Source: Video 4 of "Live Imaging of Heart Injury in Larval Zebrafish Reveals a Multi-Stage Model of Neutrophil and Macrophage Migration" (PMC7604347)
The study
The authors injure living, anaesthetised zebrafish larvae at 3 days post fertilization, either with a laser at the tip of the heart ventricle or by cutting the tail fin with a scalpel, and follow neutrophils and macrophages by live imaging.

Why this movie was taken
It belongs to the light sheet timelapses of the cut tail fin, the comparison model for the heart injury. The larva is Tg(mpx:GFP;mpeg1:mCherry): mpx:GFP (green) is used as the neutrophil marker and mpeg1:mCherry (magenta) as the macrophage marker. There is no tissue marker, so the fin and wound edge are not labelled by fluorescence. Single panel; each image is a maximum intensity projection of a 3D stack. Tail timelapses analysed in the paper were scanned every 1 min; the interval for this file is not stated separately. The first frame is labelled 1 hpi (hours post injury). The authors mark some cells of interest. Scale bar 50 µm.

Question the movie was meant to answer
What happens over time to individual neutrophils at a tail-fin wound?

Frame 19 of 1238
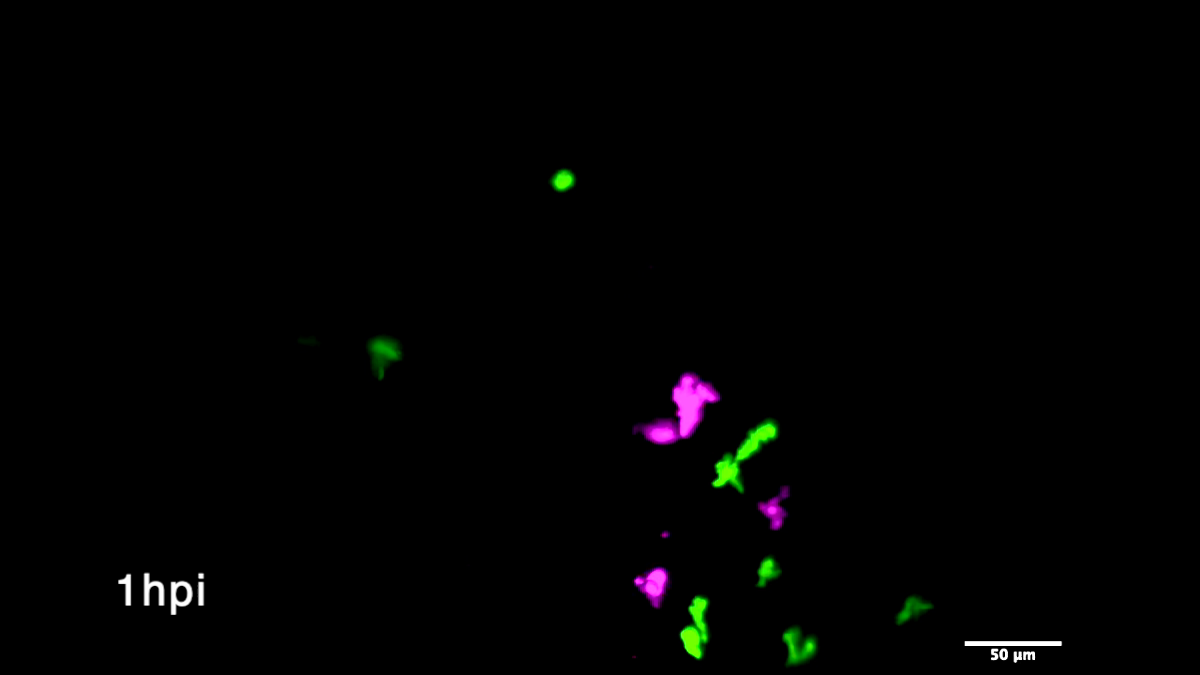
Two innate immune cell types share this cut tail fin: neutrophils, reported by mpx:GFP, and macrophages, reported by mpeg1:mCherry. In other larval wound studies, damaged epithelium releases hydrogen peroxide, lipid mediators and chemokines such as Cxcl8. Neutrophils read these signals through surface receptors and crawl through the tissue by actin-driven protrusion at the front and myosin contraction at the rear. Macrophages also arrive and clear debris and dying cells. Neutrophils can then leave by reverse migration, or die and be engulfed, and following individual cells can tell these fates apart.

At 1 hpi the response is already under way. About eight or nine neutrophils and roughly four macrophages are present, most of them loosely grouped, probably near the cut, although the wound edge is unlabelled. Most neutrophils look polarised or branched: one is stretched out and touches or overlaps a neighbour with several pointed protrusions, shapes typical of crawling cells. A lone neutrophil away from the group is compact and round, so it may be resting, turning or less viable; one frame cannot say. The largest macrophage signal is lobed and abuts a second, tapered body, and in a projection apparent contact may only be overlap in depth. No engulfed neutrophil material is evident yet.

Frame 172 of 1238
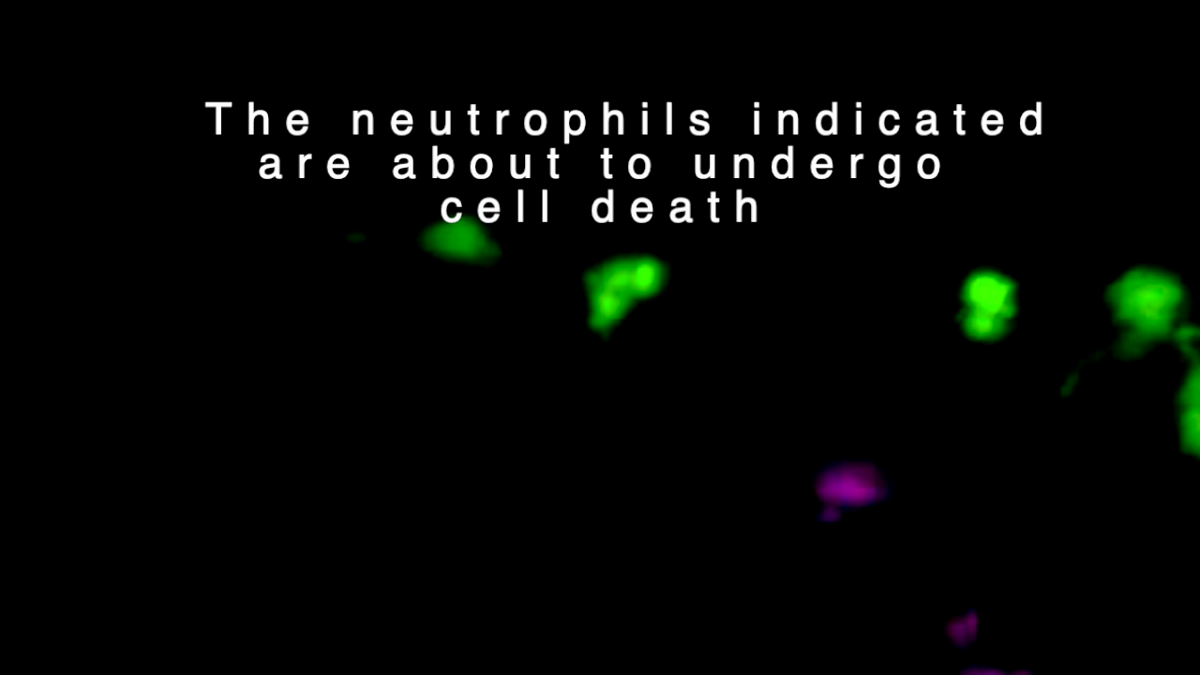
Through the first part of this interval neutrophils patrol rather than settle. They stretch, round up and change neighbours from one view to the next, and several now lie in the previously almost empty tissue above and beyond the original group. This fits repeated actin-driven protrusion and rear contraction, probably guided by changing local cues, though individual paths are hard to link. A pair at the far edge of the group behaves differently. One is the compact, lone neutrophil noted earlier: it stays within roughly 15 µm throughout while its outline keeps changing, so it is alive but nearly anchored in place, perhaps held by a local signal or already losing its drive to migrate.

Macrophages differ: the largest reshapes from lobed to branched and apparently moves away to overlap a neutrophil, while a rounded one near the lower part of the group stays almost in place.

The movie then pauses and magnifies, so the cells are not swelling. The authors' caption predicts neutrophil death, but no cell is marked yet, and no neutrophil in view is clearly fragmenting.

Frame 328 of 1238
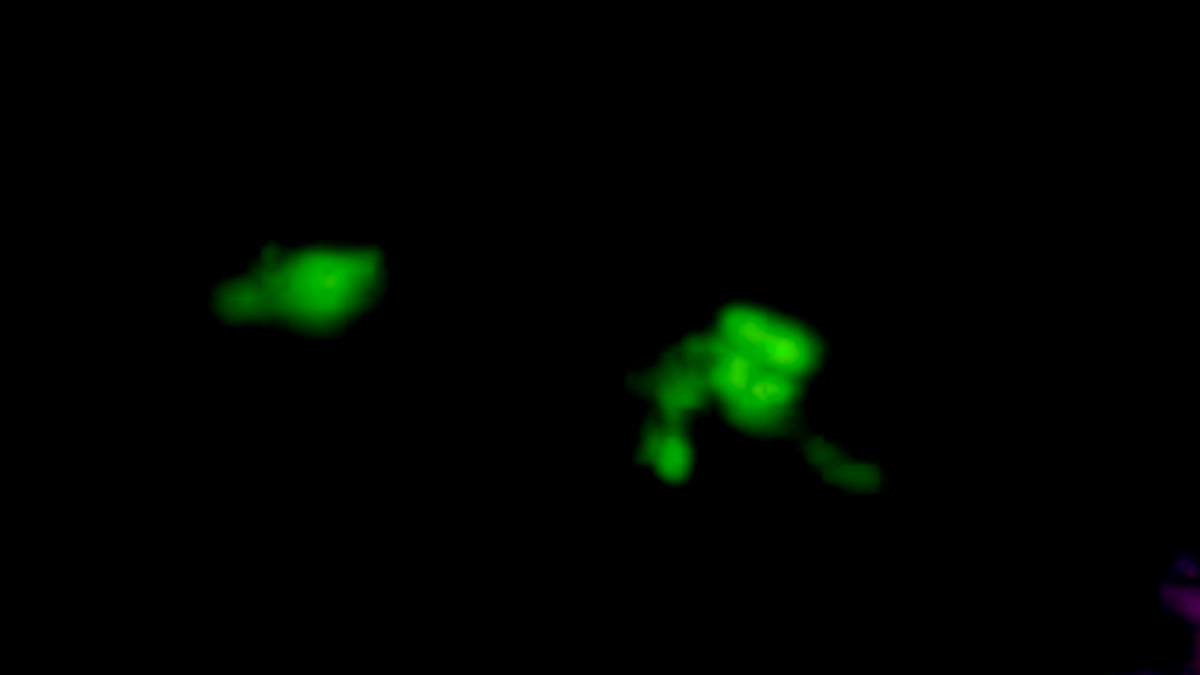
The arrowhead now identifies the doomed cell: the irregular neutrophil beside a dimmer one, the same nearly stationary cell that lay alone and compact at the start. The tissue is held still while the view enlarges, so biological change begins only when playback resumes.

The marked neutrophil then draws out into a body, a narrow neck and a bright round knob, with a smaller lobe at the opposite end. Crawling can produce this shape as protrusion and contraction pull the ends apart, but the knob and beaded tail form while the cell goes nowhere, which fits early blebbing before death better. Its dim neighbour thins into faint strands and then refills, so that cell is still moving or shifting in depth.

Meanwhile a second, intact neutrophil crawls in from the tissue nearer the wound group and by the end lies over the marked cell, its tail trailing behind as a nearly detached strip. The compact, cleft mass is therefore two overlapping neutrophils, with the marked cell's knob and beaded branch still recognisable. The visitor may be responding to a signal from the failing cell, or only passing. The only visible macrophage signal remains apart, so engulfment is not evident.

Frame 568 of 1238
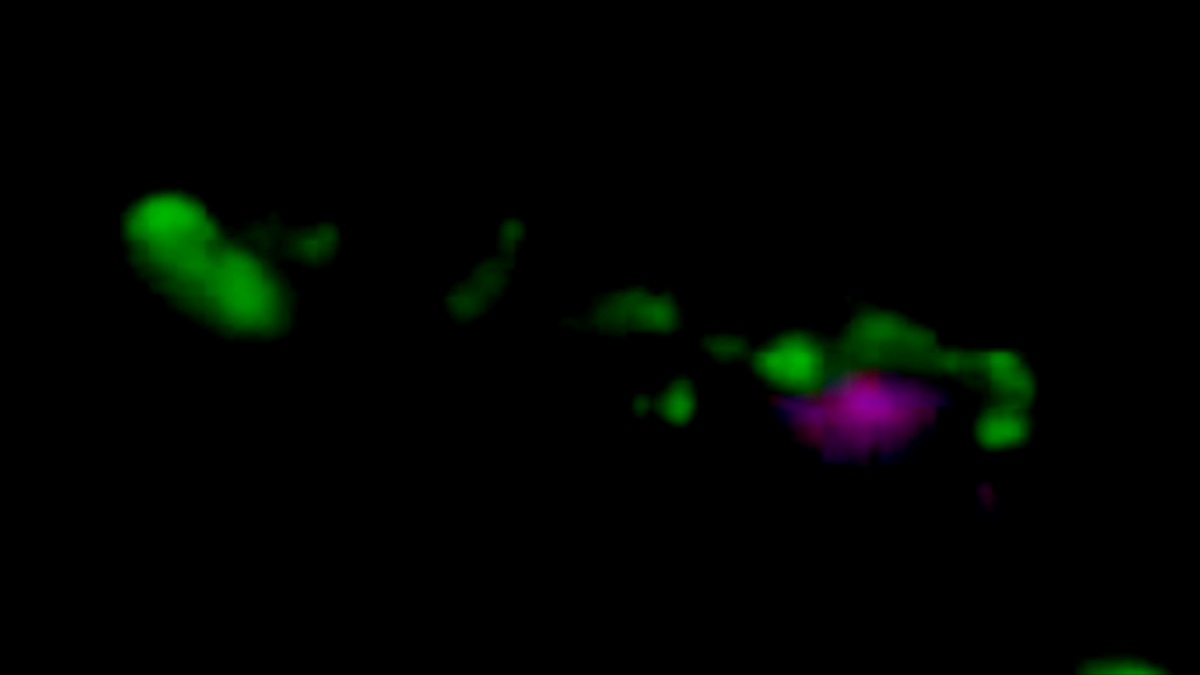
The marked neutrophil breaks up. Once the visiting neutrophil leaves, its bright knob separates from the beaded remainder and rounds into a smooth sphere about 10 µm across. The sphere holds its place and brightness for more than twenty scans without protrusions. Lost polarity with retained GFP suggests a large apoptotic body, or the rounded dying cell, whose membrane still holds cytoplasm.

Living neutrophils visit repeatedly in between. One crawls in, stretches under the sphere, covers the beads as a full body and then moves off, leaving the same beads behind. The beads do not recover: they dim, thin into a strand and end as scattered fragments, as expected if cytoplasm is divided among small pieces or partly leaks out.

A macrophage then appears beside the debris, probably drawn by "find-me" and "eat-me" signals. Faint GFP overlaps it, and in the last scan the sphere has shifted about 10 µm to press against it, while a dim neutrophil stretches along its edge. That sudden move, with nearby fragments staying put, suggests the macrophage has caught and pulled the sphere, but a passing neutrophil could also have pushed it. A new arrowhead marks the neighbouring neutrophil, still bright and changing shape, so its fate remains open.

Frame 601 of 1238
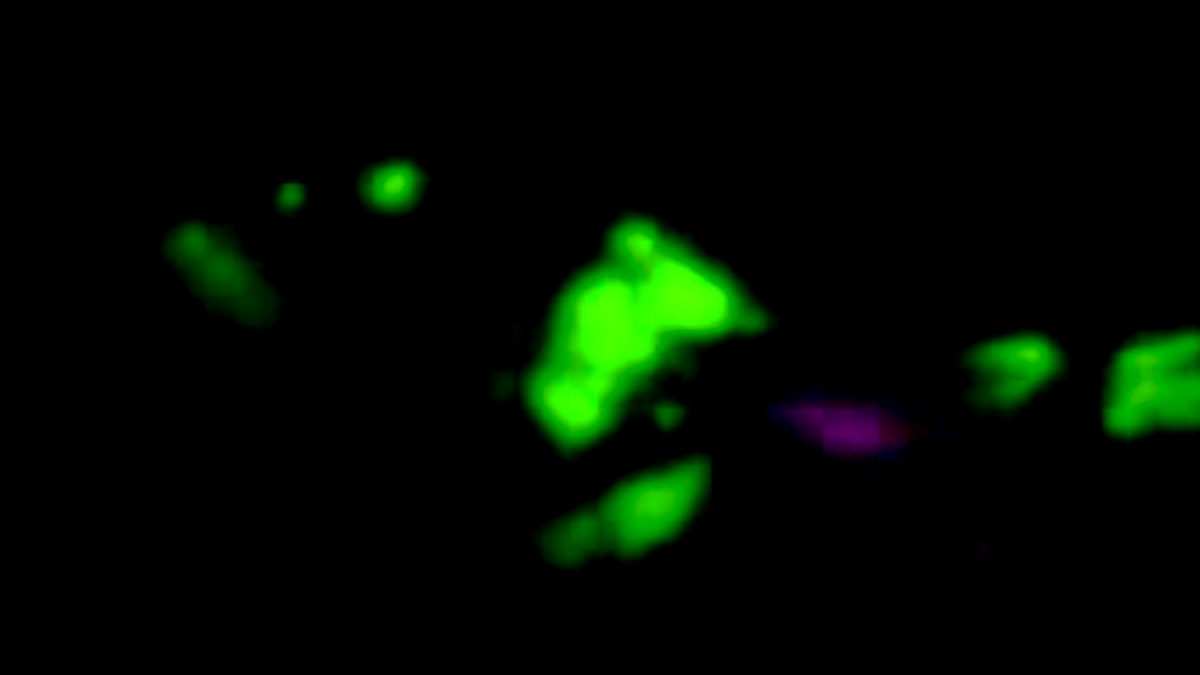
The neutrophil the authors marked second now collapses. Within two scans of playback resuming it loses about three-quarters of its GFP and shrinks to a dim, narrow body without protrusions, while pieces beside it brighten into compact round bodies. The beads fit apoptotic blebbing; the rapid loss from the main body suggests leakage through a damaged membrane, although a shift in depth or an overlapping cell leaving could add to it.

At the first site the sphere is gone one scan after touching the macrophage, and the macrophage's brightest lobe lies where it was. Uptake with loss of GFP in an acidic phagosome is plausible. Displacement is not excluded, because a brighter round GFP body lies beside the macrophage a scan later, and no GFP is clear inside it afterwards.

Living neutrophils then converge there: two bright, curved cells, one sending a loop around a dark gap, give way to a dense, lobed cluster with an elongated neutrophil beside it. In other larval wounds neutrophils swarm by relaying LTB4 and chemokines; that could explain this gathering, but chance crossings in the projection remain possible. One small fragment stays almost in place and is still visible after neutrophils pass over it, so clearance is incomplete.

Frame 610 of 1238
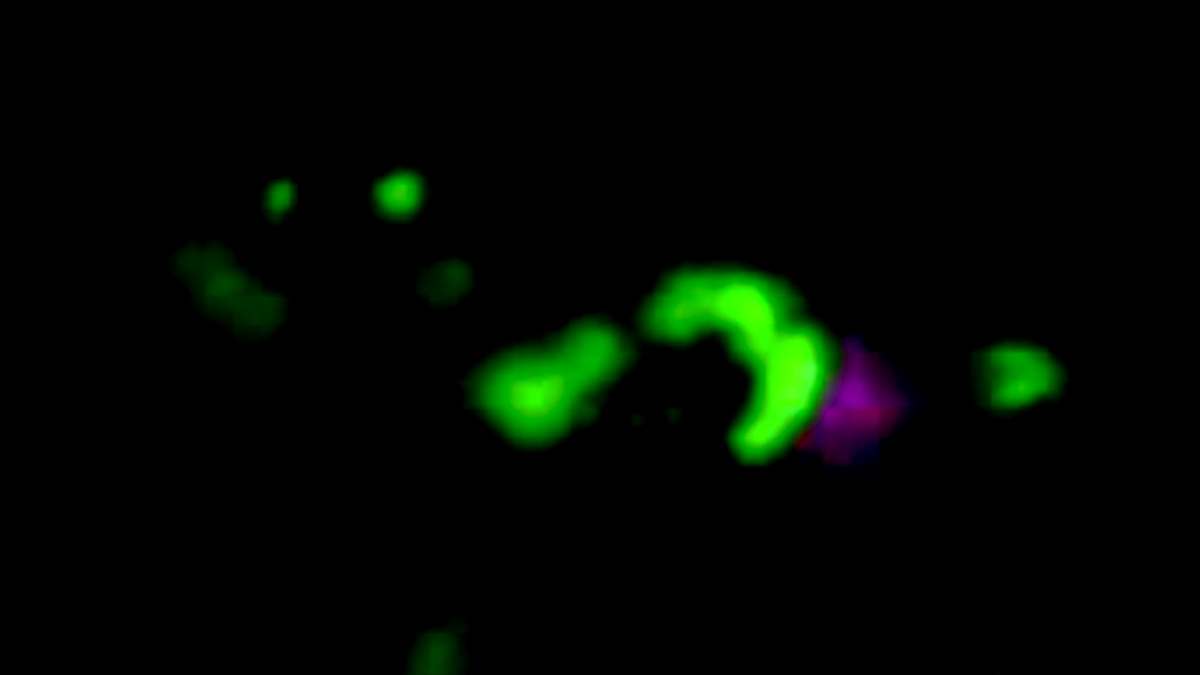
The swarm-like cluster proves short-lived: the neutrophils separate again but stay around the debris. A dimmer, two-lobed neutrophil remains at the cluster's former edge, while a very bright branched one appears below the debris. The bright signal then takes the form of a crescent pressed against the macrophage. The crescent's two lobes could be one cell bending or two end to end.

The curve surrounds much the same dark gap as the earlier loop. Neutrophils may be crawling around an unlabelled object, perhaps a dead cell that has lost its GFP, or trying to engulf it. The fragment there shrinks to faint specks, consistent with breakdown, uptake or loss of focus.

The macrophage shortens from a spindle to a broader, angular body, probably changing its protrusions. It contacts or overlaps the crescent, but no GFP is clearly inside it. The collapsed second marked neutrophil loses about half of its remaining GFP, while the compact GFP bodies shed beside it keep theirs. Its main body therefore seems to be emptying while the small pieces stay sealed.

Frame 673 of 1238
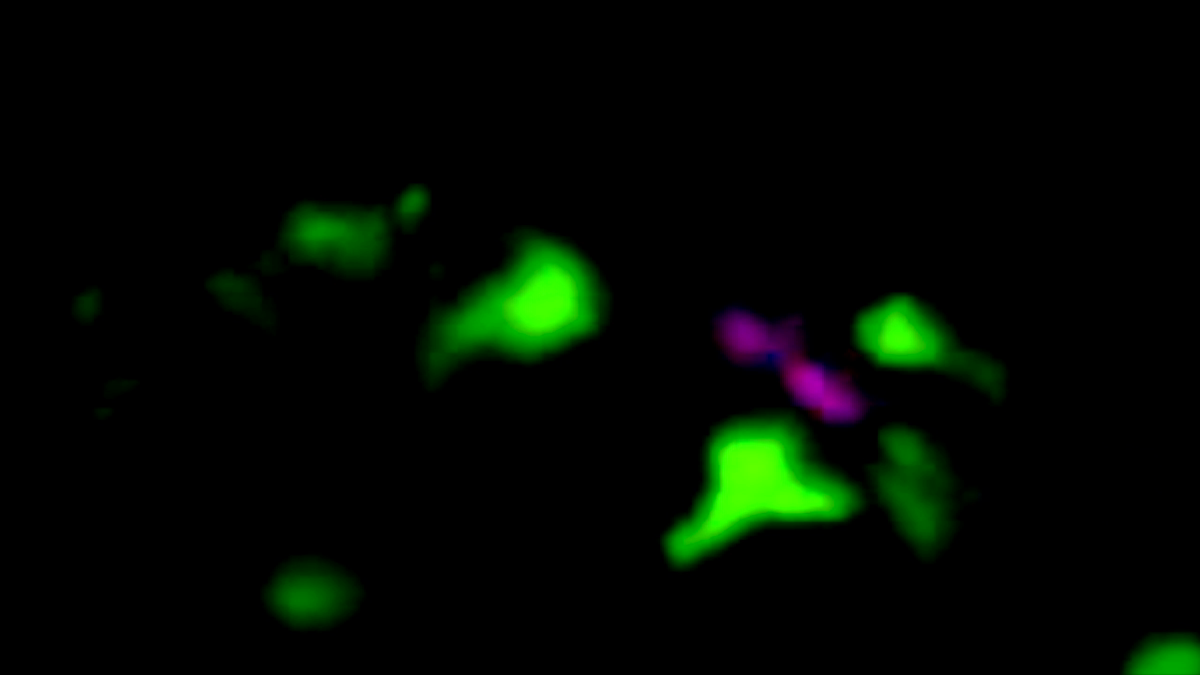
Neutrophil attention shifts from the first debris site to the second. The crescent leaves the macrophage, and neutrophils soon stretch and cluster around the compact GFP bodies beside the collapsed second marked neutrophil. This gathering is brief too: one neutrophil rounds up, then one forks there, and by the end one lies apart with a trailing tail while a dim one remains. Short-range signals from the debris could explain such visits, but crossing paths could as well. The larger GFP body and the fading remnant of the marked cell persist but shrink and dim, favouring slow content loss or breakdown over rapid uptake.

No neutrophil now curves around the old dark gap, so sustained engulfment there looks unlikely.

The macrophage elongates and brightens against two small GFP lobes, then mCherry nearly disappears as a neutrophil occupies its place. It returns as two narrow, linked lobes without clear GFP inside, so it probably thinned or left the imaged depth. A bright, branched neutrophil now crawls beside it.

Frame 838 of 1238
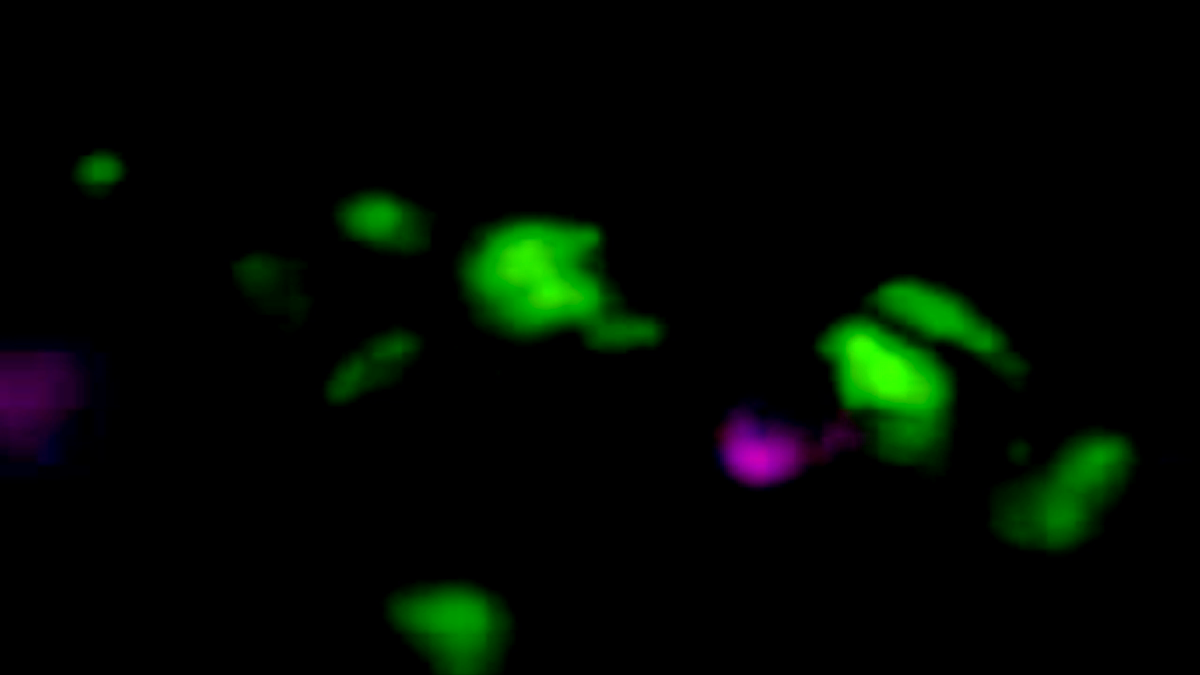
Neutrophils keep gathering and dispersing without clearing the second debris site. Several dim, stretched cells crowd around it, pack together, then separate, leaving the compact GFP body, now smaller, and the faded remnant of the second marked neutrophil. A bright neutrophil stays nearby, changing shape. The repeated visits fit short-lived local attraction, with breakdown still slow, though crossing paths remain possible.

A third arrowhead marks a slim neutrophil beside the macrophage group, with a dimmer piece in line behind it. By the end a single tapered body lies there, so the two were probably ends of one stretched cell. It retains GFP without evident fragmentation, and its fate remains open.

The macrophage's two linked lobes separate: one rounds up, cup-shaped and almost stationary, while the smaller shifts around a bright neutrophil and ends as a faint strand from the first. This could be one macrophage with a thin, mobile extension, or two cells. The hollow could be a vacuole, but holds no clear GFP. Another macrophage reaches the second site's far side without touching the debris.

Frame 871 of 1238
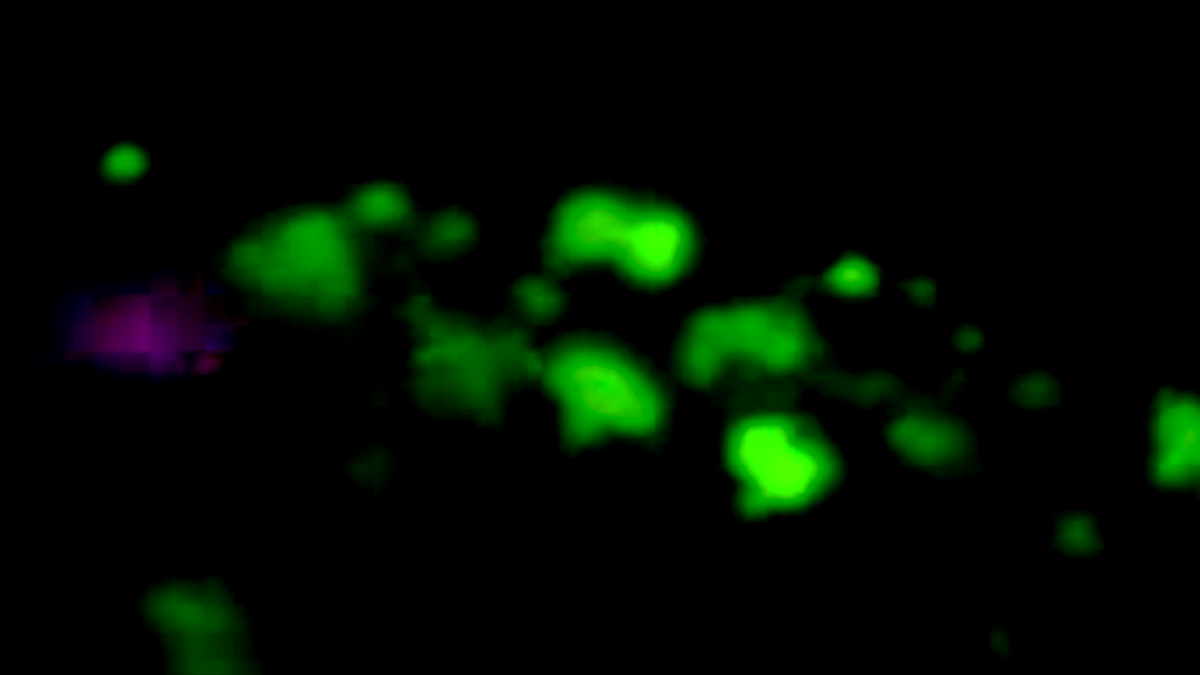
The arrowhead-marked neutrophil now appears to break up. Its tapered body first shortens around a bright head, then abruptly pinches into beads, and by the end a round GFP-bright piece and several smaller ones are scattered along its former place. This resembles the first death: probably contractile blebbing and fragmentation, with some pieces still holding cytoplasm. Dim, stretched neutrophils crowd through the debris midway, so some lobes may belong to them. One curved neutrophil remains close by, again suggesting brief local attraction.

The rounded macrophage presses against the bright neutrophil, shrinks to a remnant overlapping it, and then loses all visible mCherry while the neutrophil keeps crawling. The macrophage may have left the imaged depth or lost its contents; uptake of a macrophage fragment by the neutrophil is possible but unproven. No macrophage visibly clears the new debris.

At the second site, a compact GFP body divides into two smaller round pieces, supporting slow breakdown. The other macrophage moves closer, then dims without clear uptake.

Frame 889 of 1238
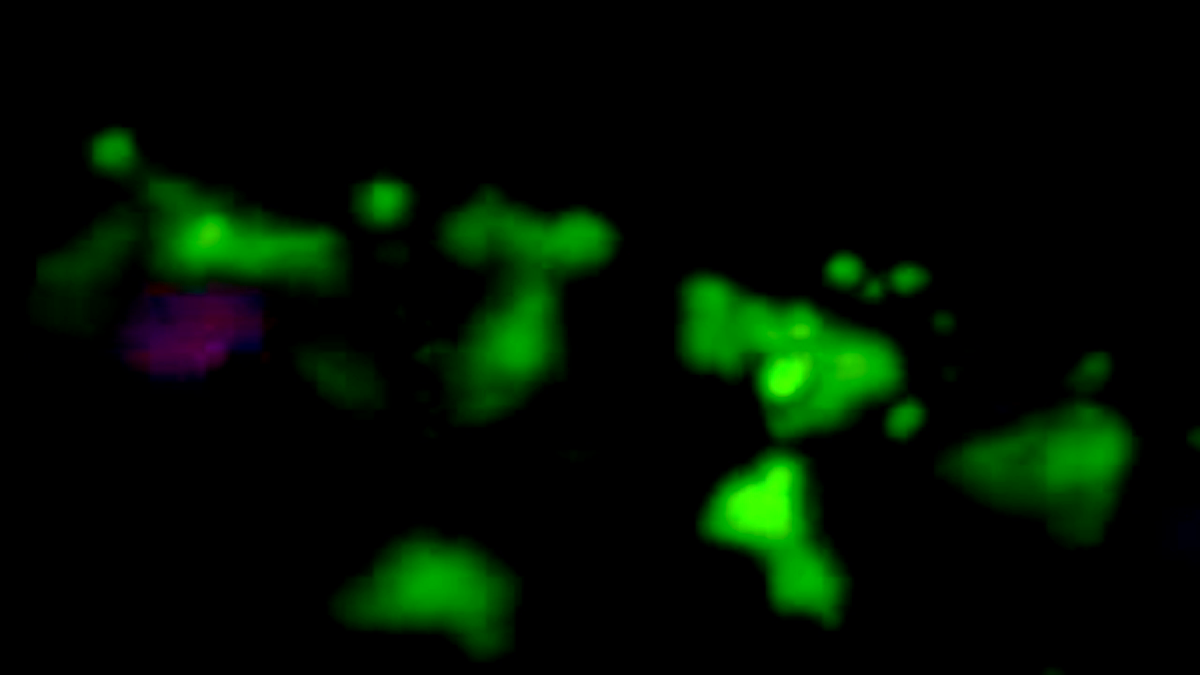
Neutrophils now swarm over the newest debris. Stretched cells weave between the fragments, partly separate, then pack into a lobed cluster with a bright round spot inside its dimmer outline, while another neutrophil probably crawls in from the far side. The spot could be an engulfed dead-cell piece, since neutrophils can take up debris in other wounds, or a piece or cell lying above or below. Clearance is incomplete anyway: several round GFP pieces remain outside the cluster.

The very bright neutrophil, which overlapped the vanishing macrophage remnant, shows no mCherry. It rounds, elongates and finally stretches into two linked lobes, so it still looks motile, although the second lobe could be another cell.

At the second site the remaining macrophage brightens again and shifts slightly, so its earlier dimming was not lasting loss. Neutrophils slide along its edge without clear GFP entering it, and one passes over a small GFP body that remains afterwards: passing contact does not guarantee uptake.

